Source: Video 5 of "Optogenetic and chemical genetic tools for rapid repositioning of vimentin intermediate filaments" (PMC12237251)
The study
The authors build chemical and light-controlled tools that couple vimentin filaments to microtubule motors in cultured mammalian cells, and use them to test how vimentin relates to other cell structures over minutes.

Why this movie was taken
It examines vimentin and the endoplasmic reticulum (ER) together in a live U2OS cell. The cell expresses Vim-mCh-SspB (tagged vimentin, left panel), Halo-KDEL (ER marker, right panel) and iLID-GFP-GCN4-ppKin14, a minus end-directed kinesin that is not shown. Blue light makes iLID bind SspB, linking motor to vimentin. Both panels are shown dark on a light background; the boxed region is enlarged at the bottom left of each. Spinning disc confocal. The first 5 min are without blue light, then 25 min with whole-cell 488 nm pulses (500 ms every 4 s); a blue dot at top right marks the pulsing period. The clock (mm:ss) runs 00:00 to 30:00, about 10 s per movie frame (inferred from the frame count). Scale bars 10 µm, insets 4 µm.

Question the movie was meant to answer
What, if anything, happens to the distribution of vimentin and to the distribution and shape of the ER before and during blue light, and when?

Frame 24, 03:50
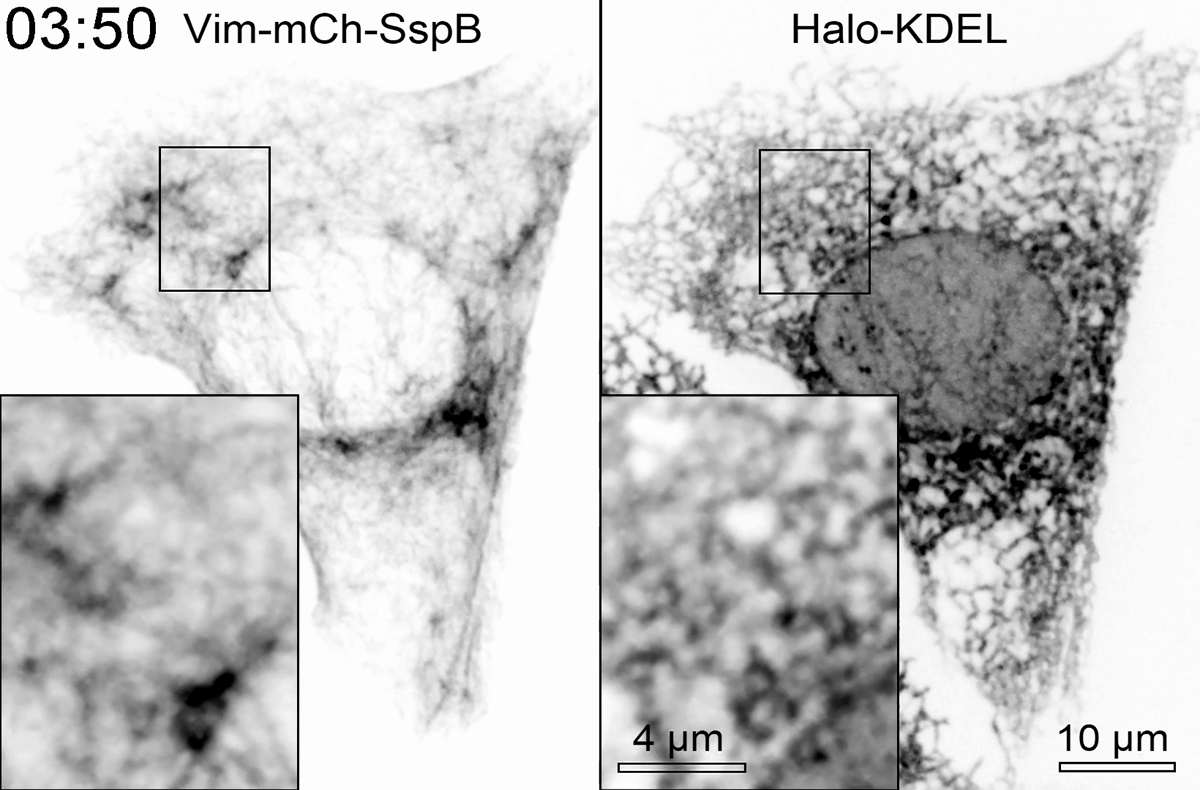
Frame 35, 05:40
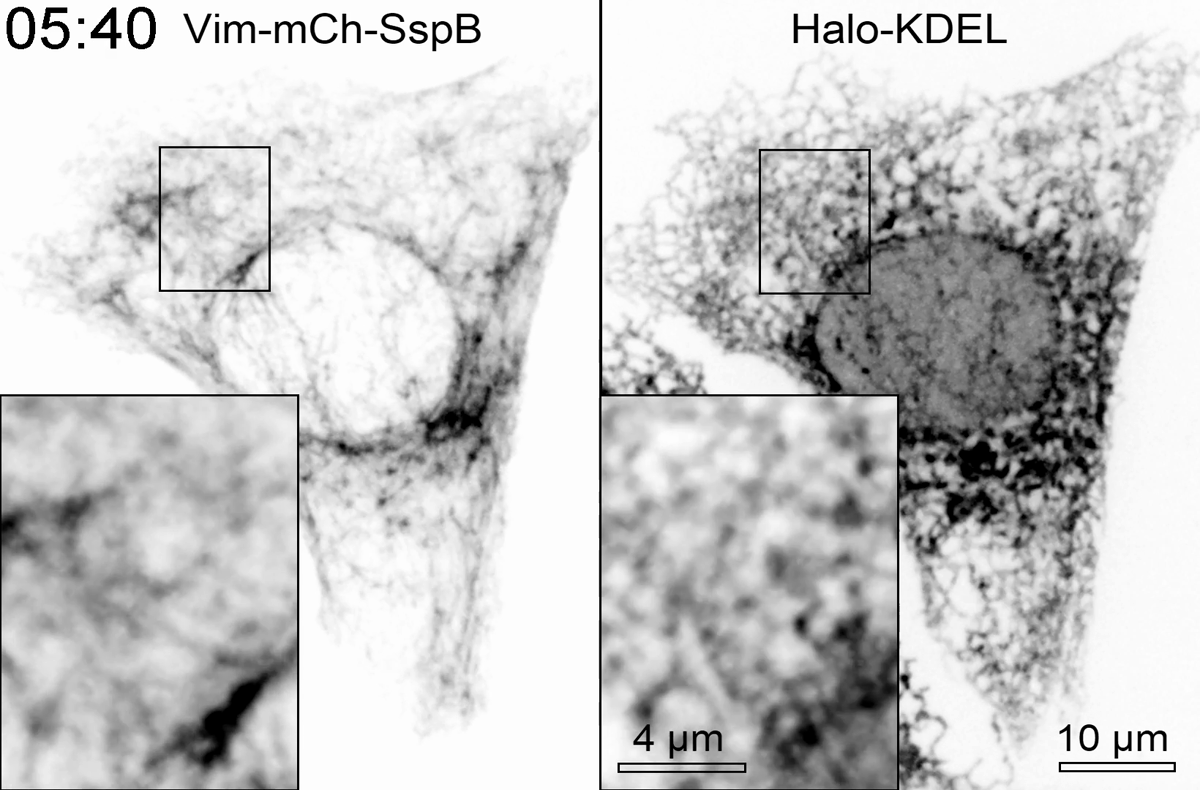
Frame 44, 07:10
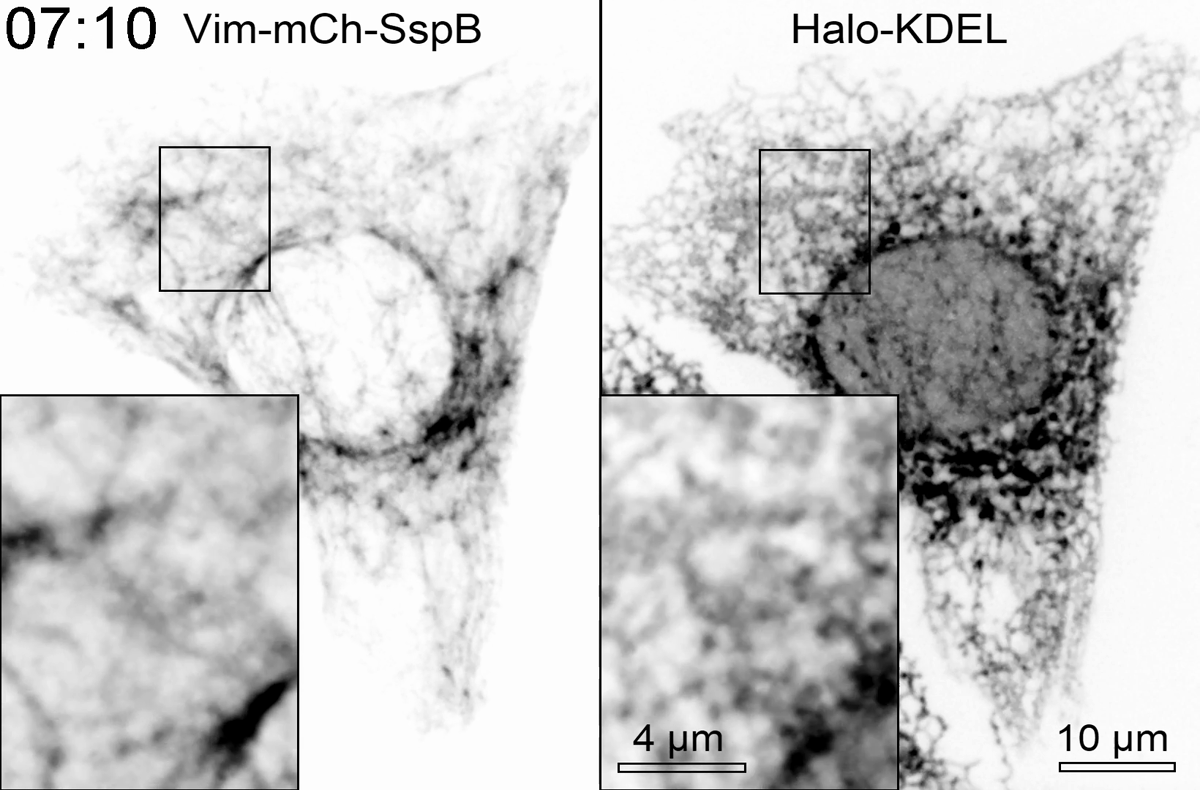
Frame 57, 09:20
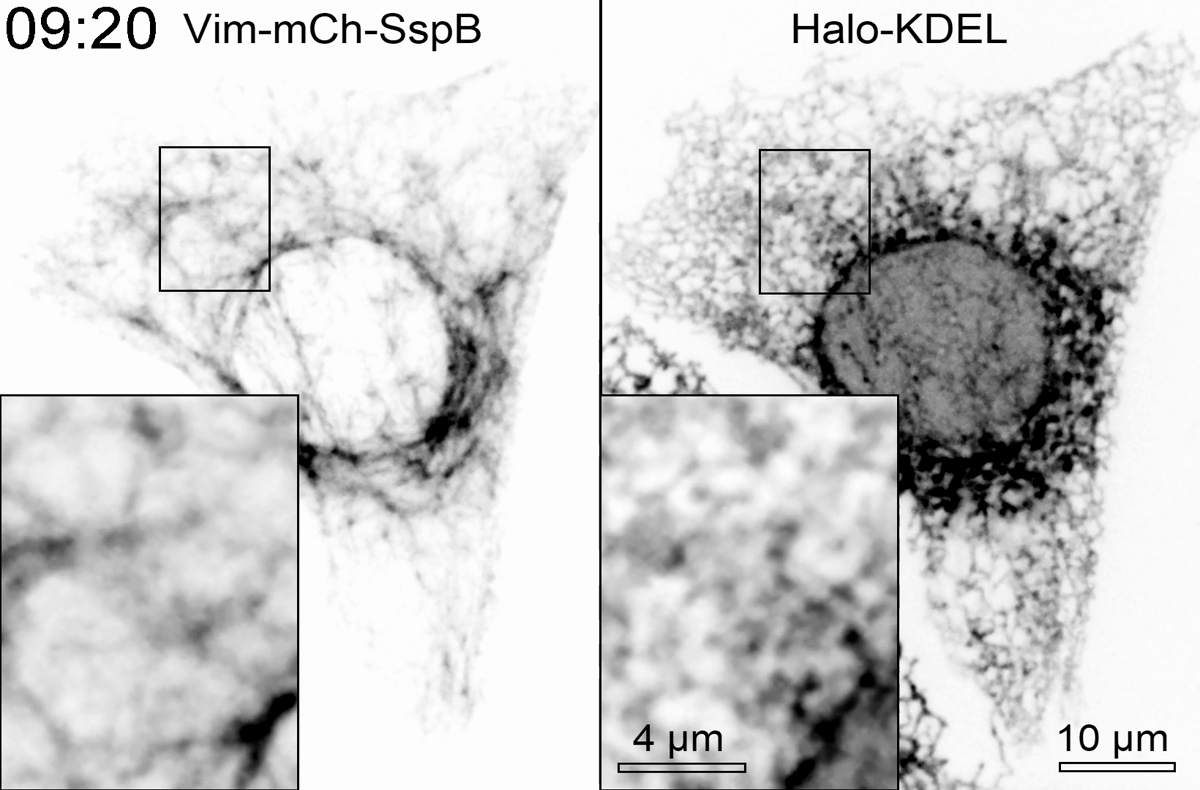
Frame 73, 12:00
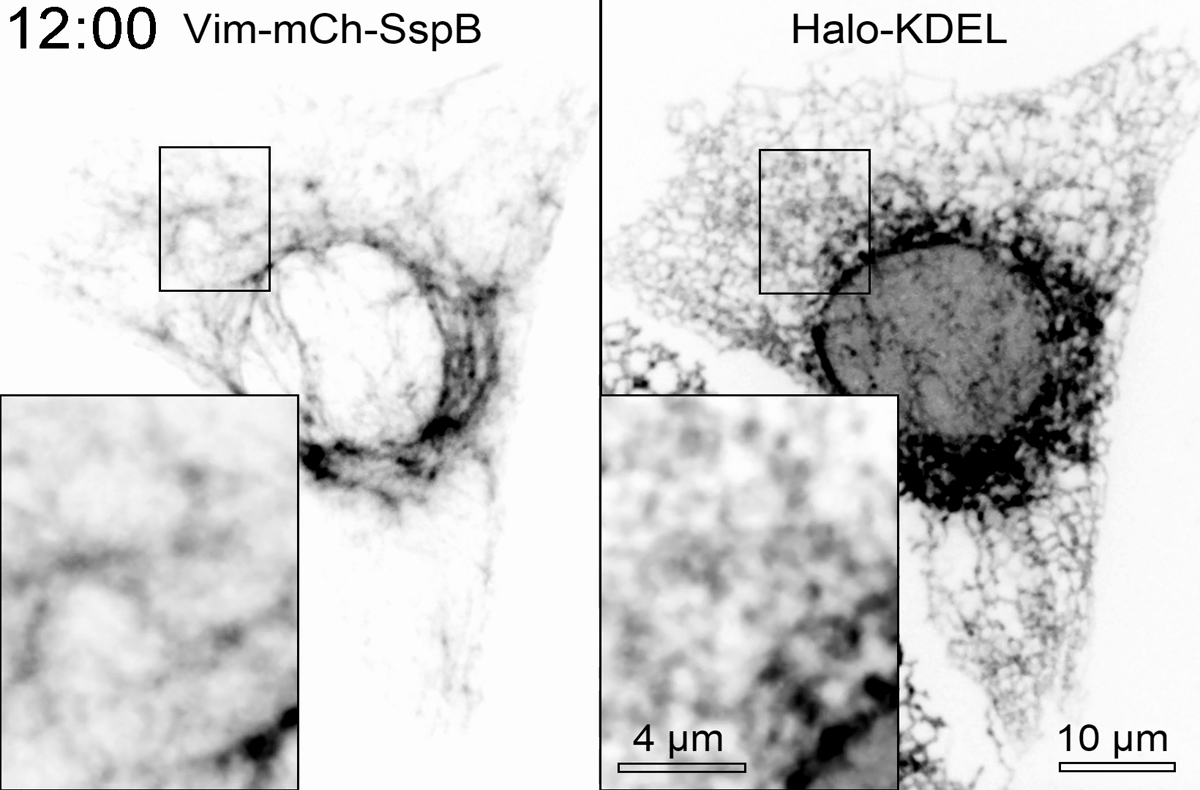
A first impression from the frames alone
ER membrane flows inward with motor-pulled vimentin from the first frames of light, but more slowly. Seen: both networks are nearly still until 05:00. Vimentin then runs toward the nucleus, and by 05:40-07:10 ER clumps crowd the nucleus in the same directions while the upper periphery pales. My earlier notes put ER flow below vimentin flow, with the lag growing by 12:00. The neighbour's ER does not drift inward. Inference: the two networks are coupled by friction or reversible links that slip. A rigid link would give equal speeds. Established: RNF26 and other ER proteins can bind vimentin, so a physical link is plausible, but this movie does not identify it.

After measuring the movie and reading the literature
Pulled vimentin drags the ER, which lags
In one cell, when light made motors pull vimentin filaments toward the nucleus, the endoplasmic reticulum (a membrane network) began moving inward within the same 10 seconds and in the same local directions, but at most places more slowly, at roughly two thirds to four fifths of the filaments' speed.

What could not be tested comes first. No movie shows light with the motor uncoupled from vimentin, or motor and light without vimentin, so the cause of the ER movement is inferred. The whole-cell-lit ER experiment is one cell.

In that cell the first reader's observation holds. Both networks are nearly still before light (median 0.03 µm/min or less), apart from a lower-tail patch drifting outward. Between frames 31 and 32 vimentin jumps to 0.67 and ER to 0.45 µm/min. Their local directions match well beyond a shared inward pattern (within-ring r 0.69-0.76, shuffled 0.12). On average ER is slower: across three window sizes and three lags every slope is 0.52-0.83. The deficit is not universal; 9-39% of moving sites lack it. Nor does the lag clearly grow. Windowed ratios fall late, but tracked points hold at 0.75-0.81 to frame 61. Bleed-through, channel bias, focus and shrinkage do not explain it.

Friction or slipping links are only one reading, and the proposed test went mostly against them: after controlling distance from the nucleus, the ratio does not follow vimentin density in six of seven windows. A mixture of carried and anchored ER remains open, because denser ER moved relatively faster later on, 0.79 against 0.58, though that too is largely shared with distance.

Other movies repeat co-movement in two of two ER cells, but not a consistent lag. Beside the light box the ratio is 1.01-1.07 in the RNF26 knockout and 0.83-1.06 in wild type, or 0.76-0.84 after removing possible bleed-through. Onset cannot be tested there. Mitochondria follow strongly and lysosomes weakly and briefly, one cell movie each, so general trapping or advection is a real alternative to specific ER links.

The source paper already reports most of this. It states that ER sheets and matrices move with vimentin and a subset returns outward, plots both for this cell (Fig. 7D), and shows partial ER loss in 8-9 cells per group with and without RNF26 (Fig. 8C). Figures 9 and S2 add no ER control. Earlier work links perinuclear ER to vimentin through RNF26, and frog extract shows networks moving together as a gel.

Left as new are a speed ratio and a shared 10-second onset, in one cell. Mechanism is untested. Interest is low.

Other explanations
1. Mixture of fully carried and anchored ER (the paper's sheets and matrices versus tubules). For: ratio falls with distance (rho -0.24 to -0.40); denser or lower-contrast ER has the higher median ratio later (0.79 versus 0.58 in frames 53-61; 0.80 versus 0.66 in 41-47); dense ER near the box moves at about 0.8-1.1. Against: early medians are alike (0.72 versus 0.69; 0.82 versus 0.82), the contrast effect is -0.14 to 0.00 after controlling distance, and knots and mesh holes give similar slopes (0.67-0.77 and 0.65-0.84). Not excluded; about 35% as the main cause of the deficit.
2. Bulk advection or trapping of all cytoplasm. For: mitochondria slope 0.76-0.90, r 0.52-0.89. Lysosomes 0.27-0.60, but r is near zero in the first window and 0.13 in the last. Against pure bulk flow: stable cell area, differing cargo fractions. Different cells and colour-merged movies, so rough. Some advection likely; pure bulk flow about 10%.
3. Light or motor moving ER without vimentin: about 5%; local match argues against, control absent.
4. Drift, focus, channel bias or bleed-through in the main movie: under 3%. In v6, high channel correlation (0.65-0.68) and lower cleaned slopes mean bleed-through is not excluded there.
5. RNF26 as necessary link: not supported in 1 knockout cell here or in the paper's 8-9 cells per group.

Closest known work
Nearest: PMC12237251 (source; passages and figures opened). Same: ER follows vimentin incompletely, then returns. Left as new: a measured speed ratio and a shared 10 s onset, in one cell.
PMC10505911 (passages opened): vimentin and RNF26 restrain perinuclear ER; same pairing, tested by depletion, no pulling.
PMC7759381 (passages opened): in frog egg extract, ER, F-actin, keratin and microtubules largely co-move like a gel, measured with PIV; similar idea and method, different system, no pulled vimentin.

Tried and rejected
Rejected for the main movie: channel bias, bleed-through, shrinkage and focus, shared radial geometry alone, choice of window or lag. Not supported: ratio set by vimentin density once distance is controlled. Not settled: ER density or type as cause (dense regions did run faster later), steadily growing lag (windows say late fall, tracked points do not). Failed: blue-dot detection, strong neighbour control. Correction to my first version: it said dense and sparse ER behave alike, which holds only early or after controlling distance. Movies 1-4 not opened: their captions list no ER marker.

